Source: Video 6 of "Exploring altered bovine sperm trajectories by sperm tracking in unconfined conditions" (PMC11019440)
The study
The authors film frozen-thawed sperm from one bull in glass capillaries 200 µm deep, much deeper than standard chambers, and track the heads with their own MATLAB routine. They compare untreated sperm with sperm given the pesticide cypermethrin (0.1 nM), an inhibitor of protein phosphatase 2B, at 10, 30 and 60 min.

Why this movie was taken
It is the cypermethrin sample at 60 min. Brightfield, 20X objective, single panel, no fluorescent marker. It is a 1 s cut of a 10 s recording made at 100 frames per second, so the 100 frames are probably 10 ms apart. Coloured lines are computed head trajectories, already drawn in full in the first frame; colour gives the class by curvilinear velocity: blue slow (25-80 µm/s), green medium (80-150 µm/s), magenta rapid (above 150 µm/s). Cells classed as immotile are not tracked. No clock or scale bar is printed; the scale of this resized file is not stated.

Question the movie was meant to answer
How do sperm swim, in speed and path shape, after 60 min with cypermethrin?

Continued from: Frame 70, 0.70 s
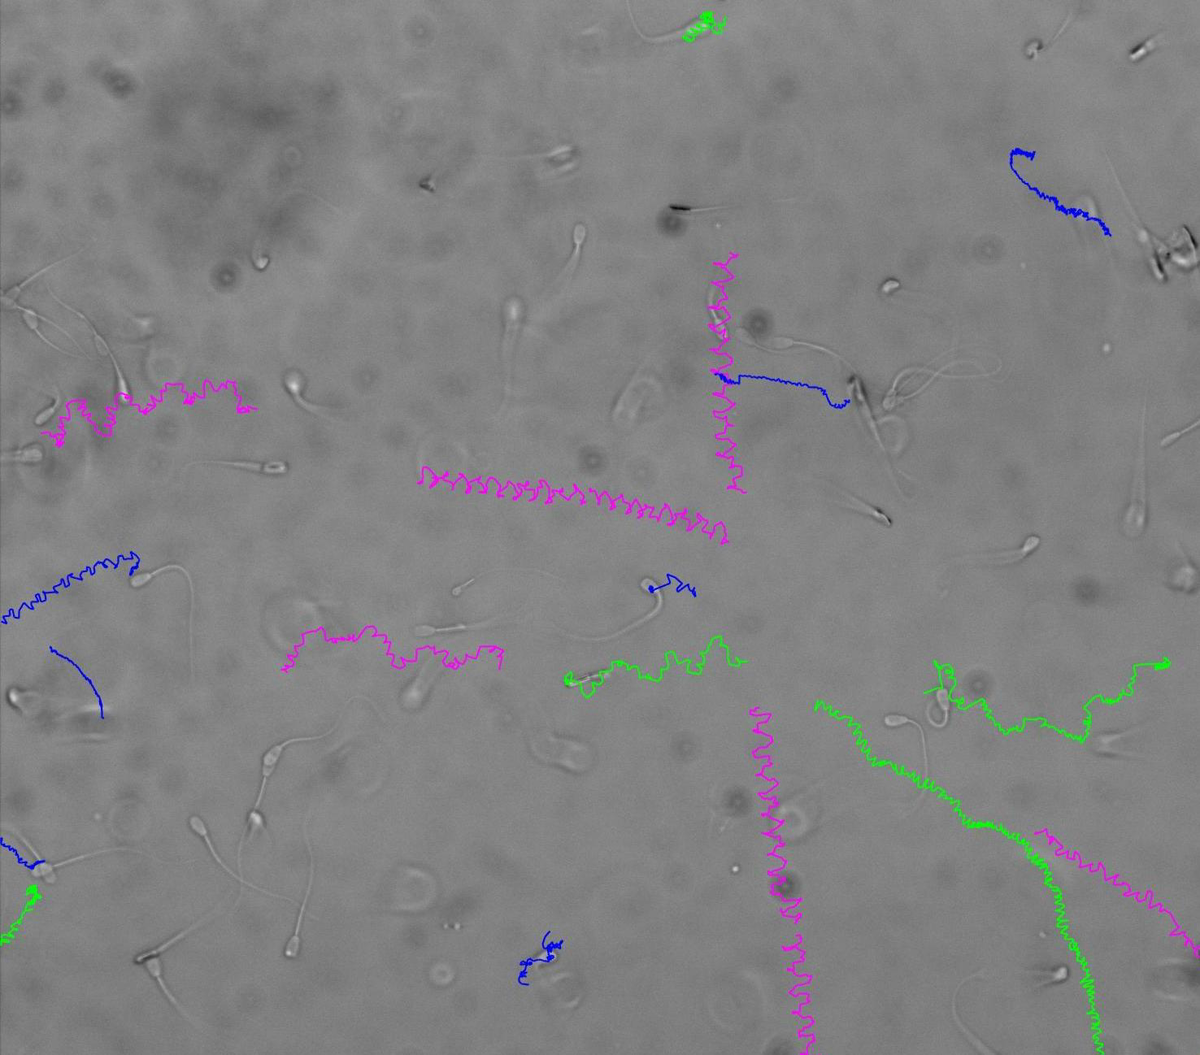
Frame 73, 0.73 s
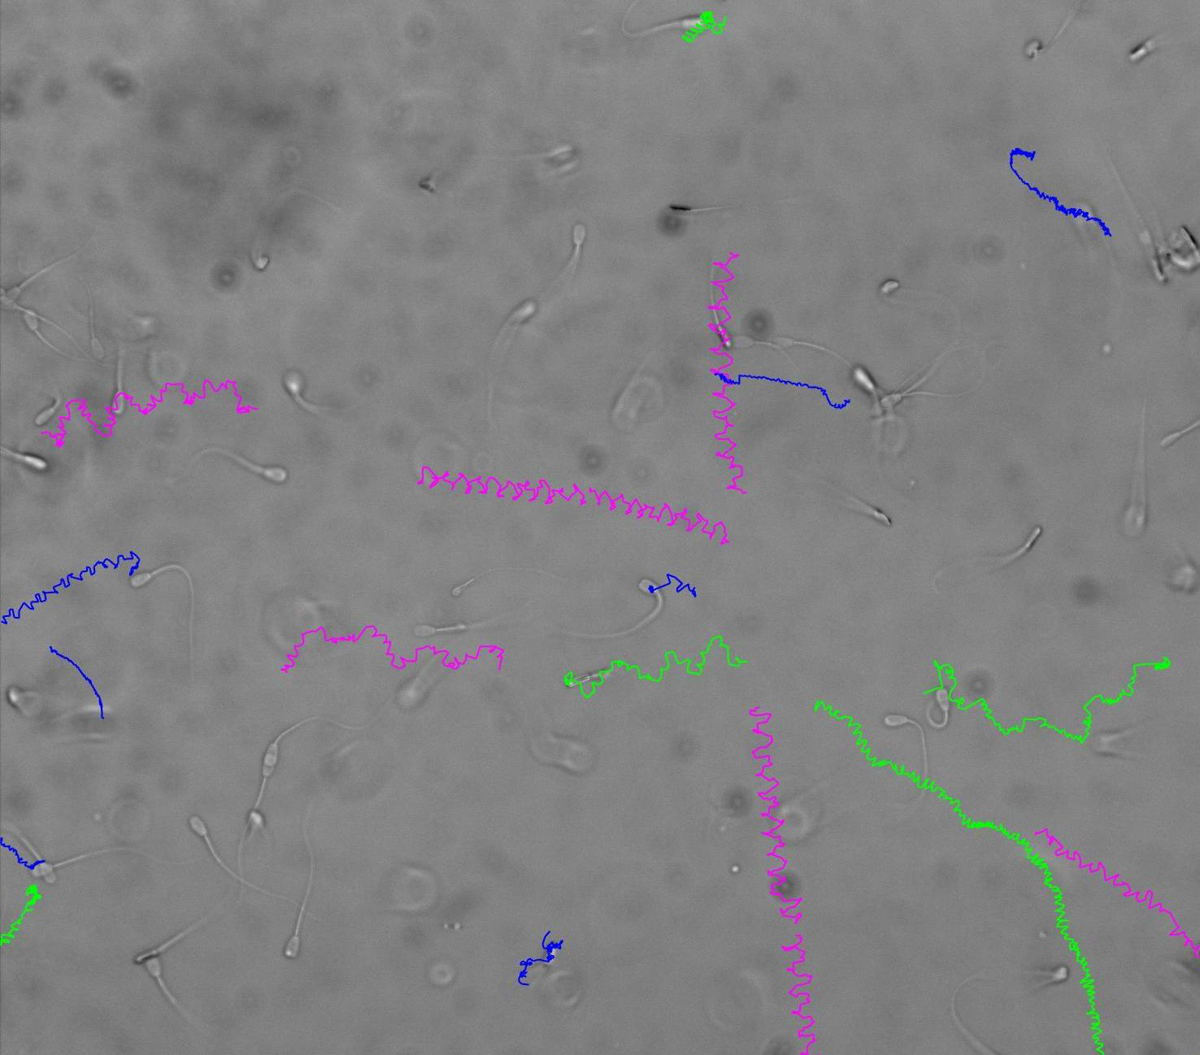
Most free sperm pass through part of a swing, and their heads roll with it. The central sperm tilts and narrows from its upright broad face, then reopens as its tail bows. The mid-left cell goes from narrow to broad while its straight tail arches. The centre-right head stays broad through 0.71 s and is edge-on by 0.72 s, about 60 ms after its last edge-on view, a slower half turn than the usual 40 to 50 ms. The sperm on the vertical rapid track is again a thin edge by 0.72-0.73 s and advances slightly.

Right of centre, the free sperm's head changes from dark and edge-on to bright and broader as it draws level with and begins to leave the joined group, suggesting roll with some out-of-focus tilt. Its tail still lies across the group, so the two are easily confused. The group's own loop opens into spreading strands, which favours separate flagella over one curled tail; its head stays in place. The lower-left pair's far tail also re-bends without carrying its head away.

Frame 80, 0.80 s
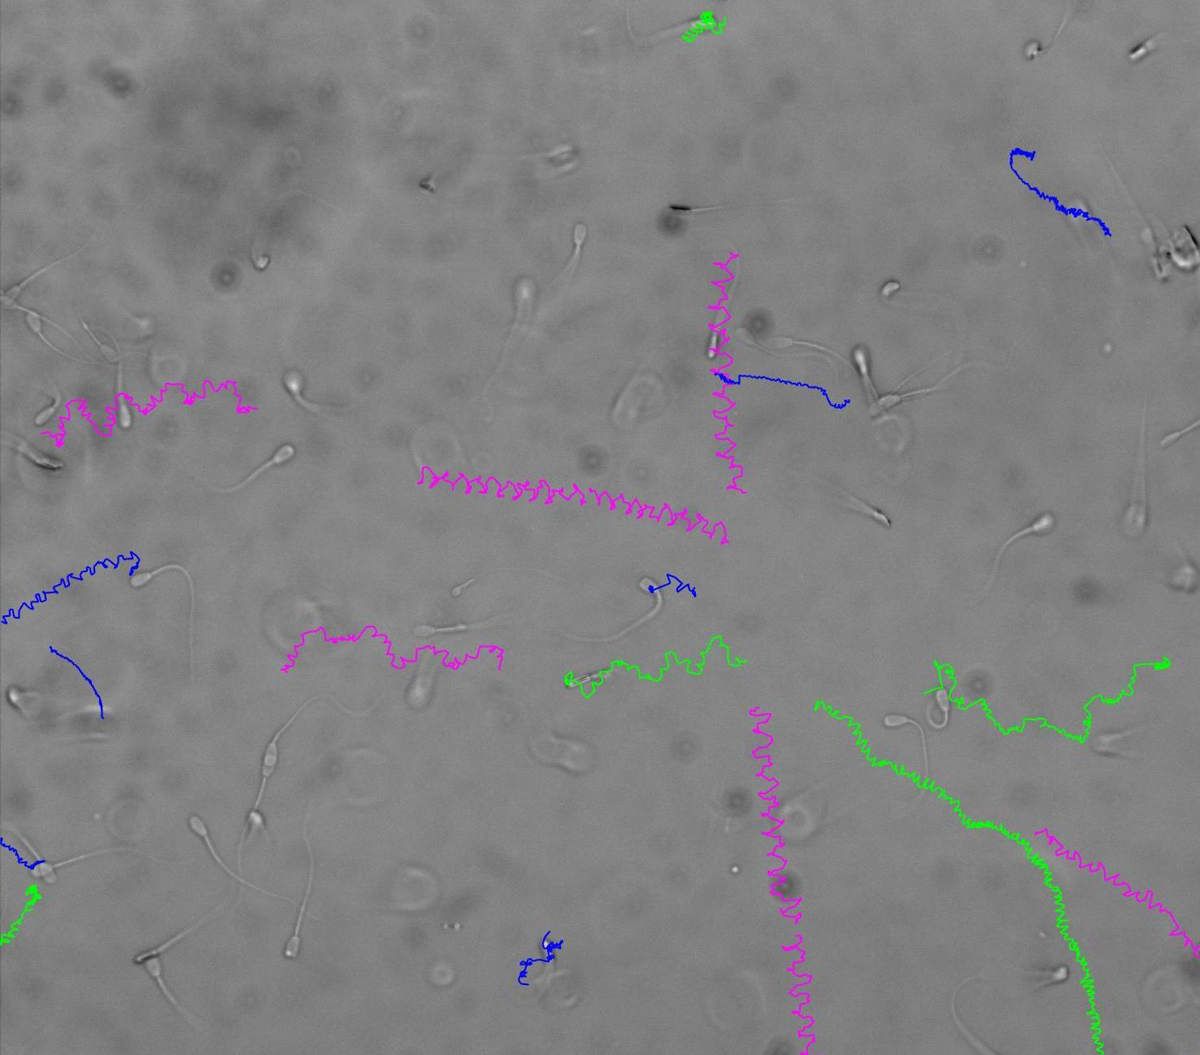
The free sperm complete about one head roll and carry on forward. The head of the vertical-track cell is edge-on near 0.73, 0.77 and 0.80 s, with broad views between, while its head tilt and the tail curve behind it reverse. Two half turns therefore take roughly 70 to 80 ms, consistent with earlier rates and shorter than one of this cell's 120 ms swings. The mid-left cell swings from one side of its course to the other as its arched tail straightens. The centre-right sperm makes its next half turn in about 40 ms (edge-on at 0.73 and about 0.77 s), so its slow 60 ms turn was not sustained.

The central cell advances roughly two-thirds of a head length, in line with its earlier progress.

Right of centre, the free sperm pulls ahead of the joined group by nearly a head length, its head upright and rolling, with its tail still trailing across the group. The group's tail loop re-forms by 0.77 s and opens again, so the opening was probably one beat phase, although several strands still suggest separate flagella.

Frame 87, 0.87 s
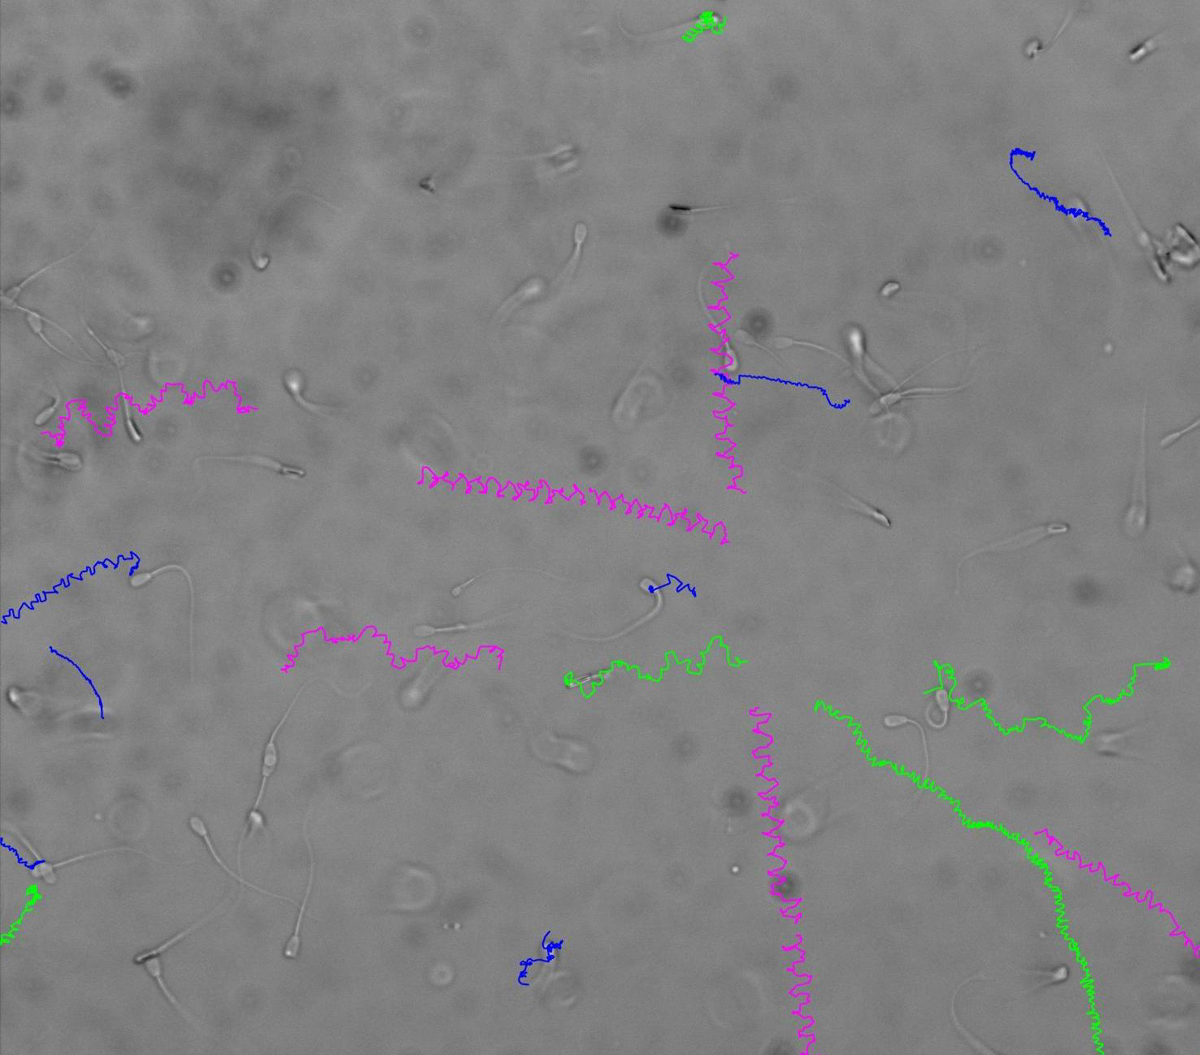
The swimming sperm keep beat, roll and thrust going together, so their flagella show no sign of tiring over this short record. The mid-left cell is edge-on at 0.83 s, broad at 0.85 s and edge-on again by 0.87 s, its usual 40 ms half turn, while it moves forward and its tail changes curvature. The upper-left sperm takes about 50 ms (0.82 to 0.87 s) and heads across the rapid track rather than along it, so that path probably records another cell. The sperm on the vertical track opens from edge to face and swings across its course as its tail bows to the other side.

In the lower-left joined pair, the far tail lifts into a bend that moves out toward its tip while its head pivots a little in place, again showing active dynein without travel.

Right of centre, the free sperm turns from edge to broad and now swims clear of the joined group's head by more than two head lengths; only its trailing tail still overlaps the group. The group's own tail strands separate again, which favours several flagella.

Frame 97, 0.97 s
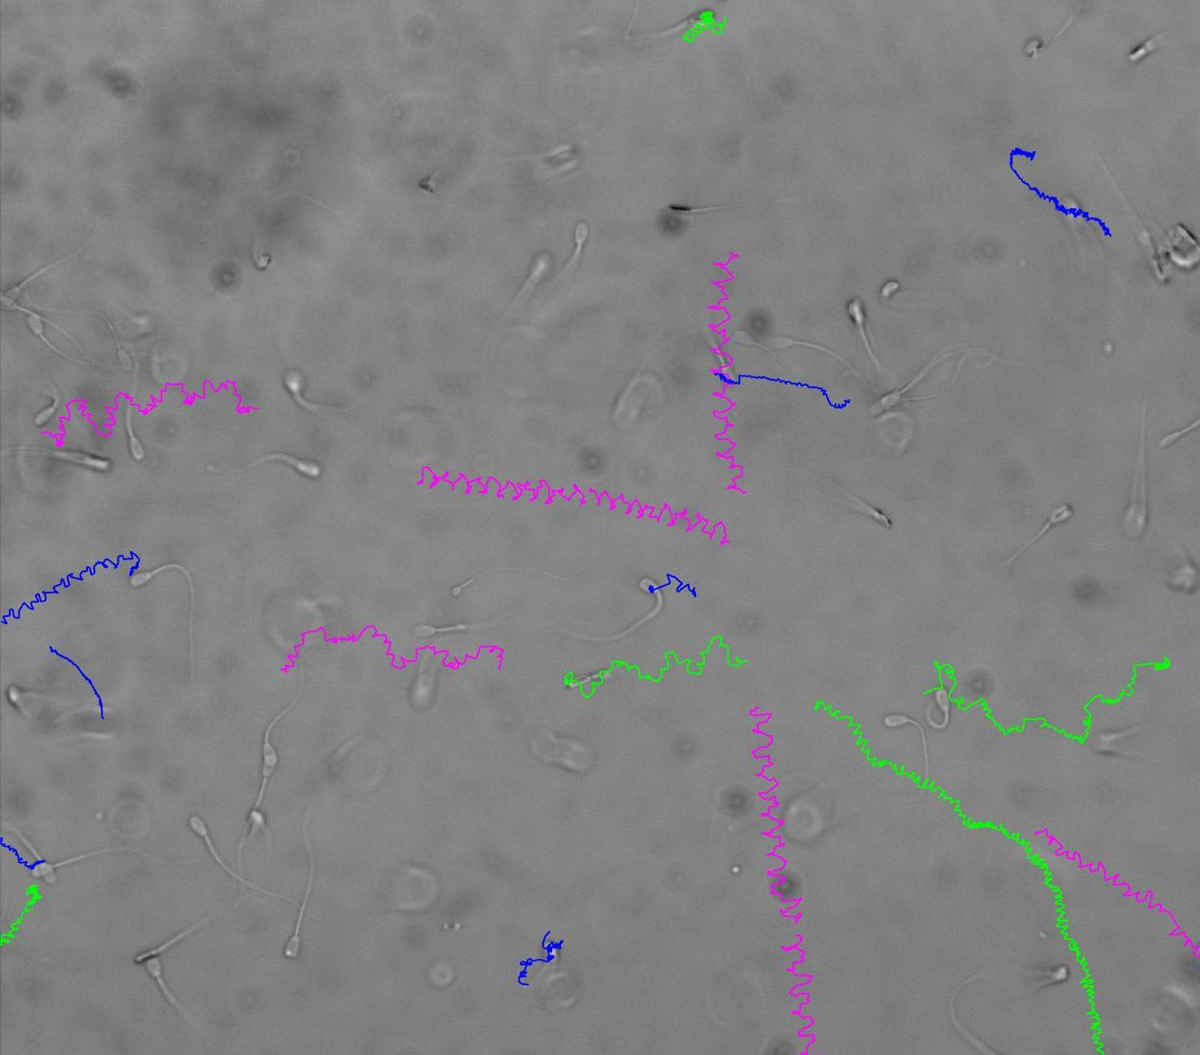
The free sperm complete about one full side-to-side swing, with head roll continuing alongside. The mid-left cell shows this best: its head points to one side of its course near 0.85 s, to the other at 0.92 s and back by 0.97 s, while its tail curve reverses and returns. That is between seven and eight swings per second. The head is edge-on near 0.87, 0.92 and 0.95 s, so it rolls faster than it swings. Since a rolling cell shows a mixture of beat and roll, its flagellum is probably beating faster than its head appears to swing. The central sperm also swings across and back. It and the left-edge cell each advance nearly one head length, roughly 80 µm/s on the 9 µm assumption. The upper-left cell moves further away from the rapid track, so that path is not recording its movement now.

Right of centre, the free sperm advances more than one head length and its tail now stops short of the joined group, so it has passed clear. The group's head stays put while its tail strands re-bend. Motor activity and net travel thus differ widely at 60 minutes, but without the control none of this can be assigned to cypermethrin.

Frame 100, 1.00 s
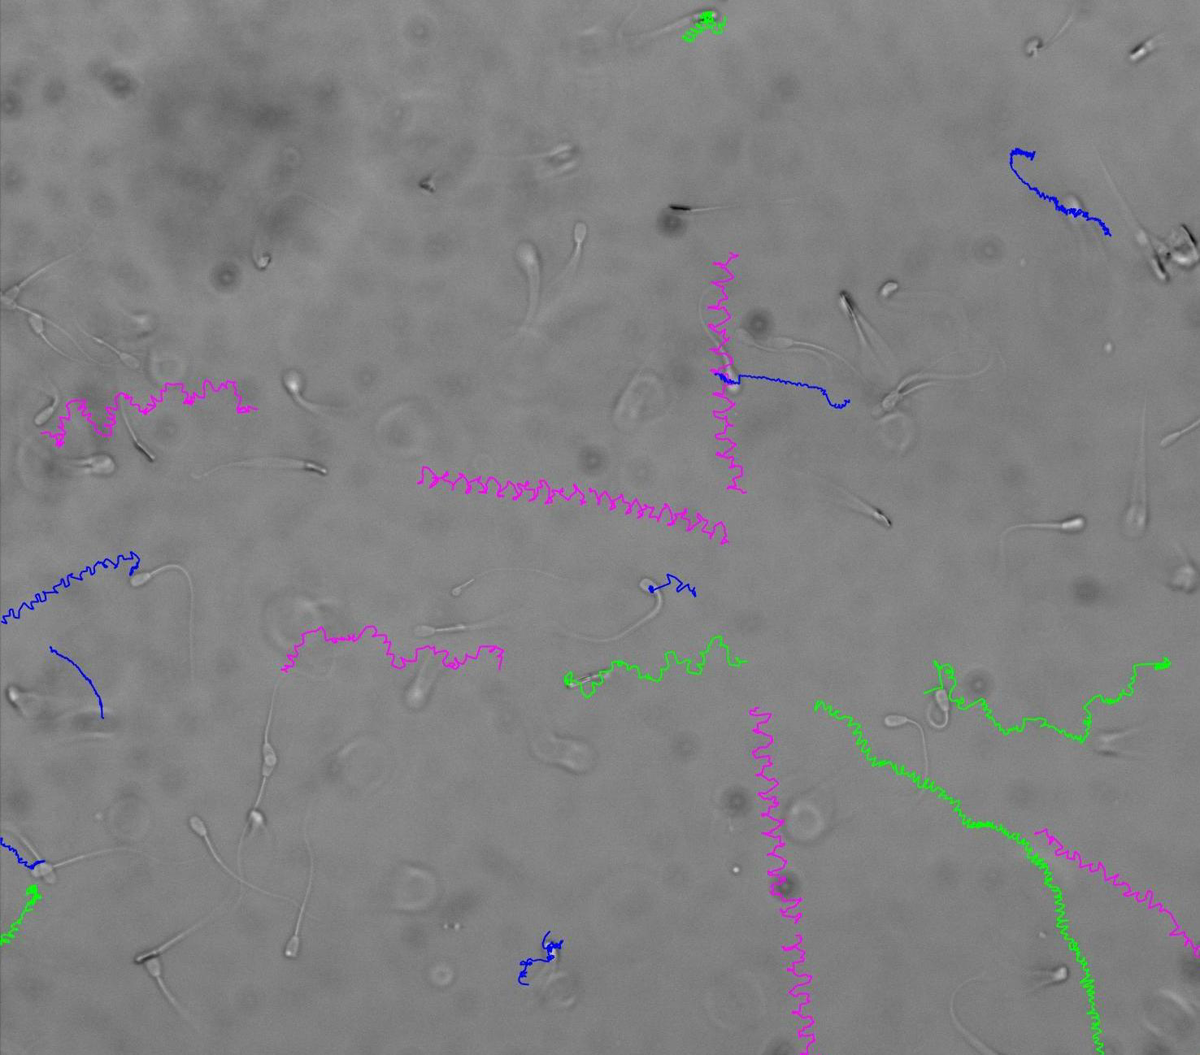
The swimming sperm finish the record still beating and still out of step with one another. The mid-left cell turns from broad face to edge-on by 1.00 s, about 50 ms after its last edge-on view, as its arched tail straightens. The upper-left and upper right-of-centre heads also narrow to thin edges, while the left-edge cell opens to its face. The centre-right head swings roughly 45 degrees and its straight tail bends sharply behind it. This is plausibly one power swing that adds more to curvilinear velocity than to progress.

In the lower-left joined pair, the far tail's bend moves out toward the tip, straightening behind it while the head goes nowhere. The hooked far-left cell remains still, with no sign of beating. Heads of free cells have swung at roughly 6 to 16 per second, each cell keeping its own rate, and thrust became travel only in free cells. Whether calcineurin inhibition altered this needs the untreated sample.

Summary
Each sperm is pushed by dynein-driven bends travelling down its flagellum, while the sideways reaction swings its flat head and the cell rolls. Each free swimmer keeps its own rate: heads swing about 6 to 8 times per second in the centre-right, mid-left and vertical-track cells, and about 13 to 16 in the central, upper-left and pair's upper cells. The central, mid-left and vertical-track heads turn edge-on about 25 times per second, or roughly 12 rolls per second; the upper-left makes about nine. Rocking instead of full rolling cannot be excluded.

Several sperm cross clear distances headfirst in 1 s. The one on the vertical rapid track reaches its start by about 0.2 s and covers roughly half of it by 1.00 s.

Right of centre, the two overlapping sperm at 0.00 s are free and separate by 0.21 s. One swims away to the side. The other, the fastest cell measured, passes the stationary group (about 0.54-0.80 s) and clears it by 1.00 s. The group only sweeps its tails. In the lower-left pair the upper cell beats without travelling but pivots steadily in place, through about 150 degrees. The far-left hooked cell stays still.

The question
The movie answers partly. At 60 minutes the sperm are mixed: some swim fairly straight courses with regular swings, some meander or turn, and others beat in place or do not move. Assuming a 9 µm head [PMC6584538], free swimmers progress very roughly 50 to 95 µm/s. The rapid class exceeds 150 µm/s because curvilinear velocity counts sideways swings.

Path shapes come mainly from the computed tracks. A few cells visibly follow theirs: the vertical-track sperm (0.21-1.00 s), two cells on compact tracks at the top and bottom, and a faint slow cell at upper right. Most tracks probably record other times.

The untreated 60-minute movie looks much the same cell by cell: two sperm measured there swing about 9 and 12 times per second, turn edge-on about 25 and 19 times per second, and progress at roughly 70 to 75 µm/s. More sperm travel in that field (about 20, against seven here), but the untreated 10-minute field has only about ten. One short field per condition therefore shows no effect of cypermethrin.

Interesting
Roll and swing are linked but not one to one: edge-on views come about three per swing in the vertical-track and mid-left cells, two in the central cell, fewer in the upper-left. A beat seen on a rolling cell would appear slowed by the roll, so the flagella probably beat nearer 20 per second. The mid-left head's weaker, faster wobble near 32 per second fits this, as do the stationary group's tails, at about 16 to 20. In 3D imaging of bull sperm, tails beat at about 24 to 26 per second as seen from the head [PMC6199306]. I am fairly sure of the measured rates, less so of this decomposition. Three-dimensional, faster imaging, or a marker on one face of the head, would test it and separate rolling from rocking.

In the lower-left pair, a bend runs toward the tail tip while the cell goes nowhere (0.63-0.66, 0.87 and 1.00 s). Motor activity is clear, and the one-way pivot suggests a biased beat about a fixed point, but whether it sticks to glass or to its partner is not shown. Non-stick coating and gentle flow would test this, and would show whether "immotile" counts include beating cells.

Hooked tails, such as the far-left cell's, hold their curve all second. Thaw or osmotic damage, lost ATP, or calcium-locked dynein could explain this; I am sure only of the stillness. Viability and calcium dyes, ATP reactivation of demembranated cells, and untreated thawed controls would distinguish them.

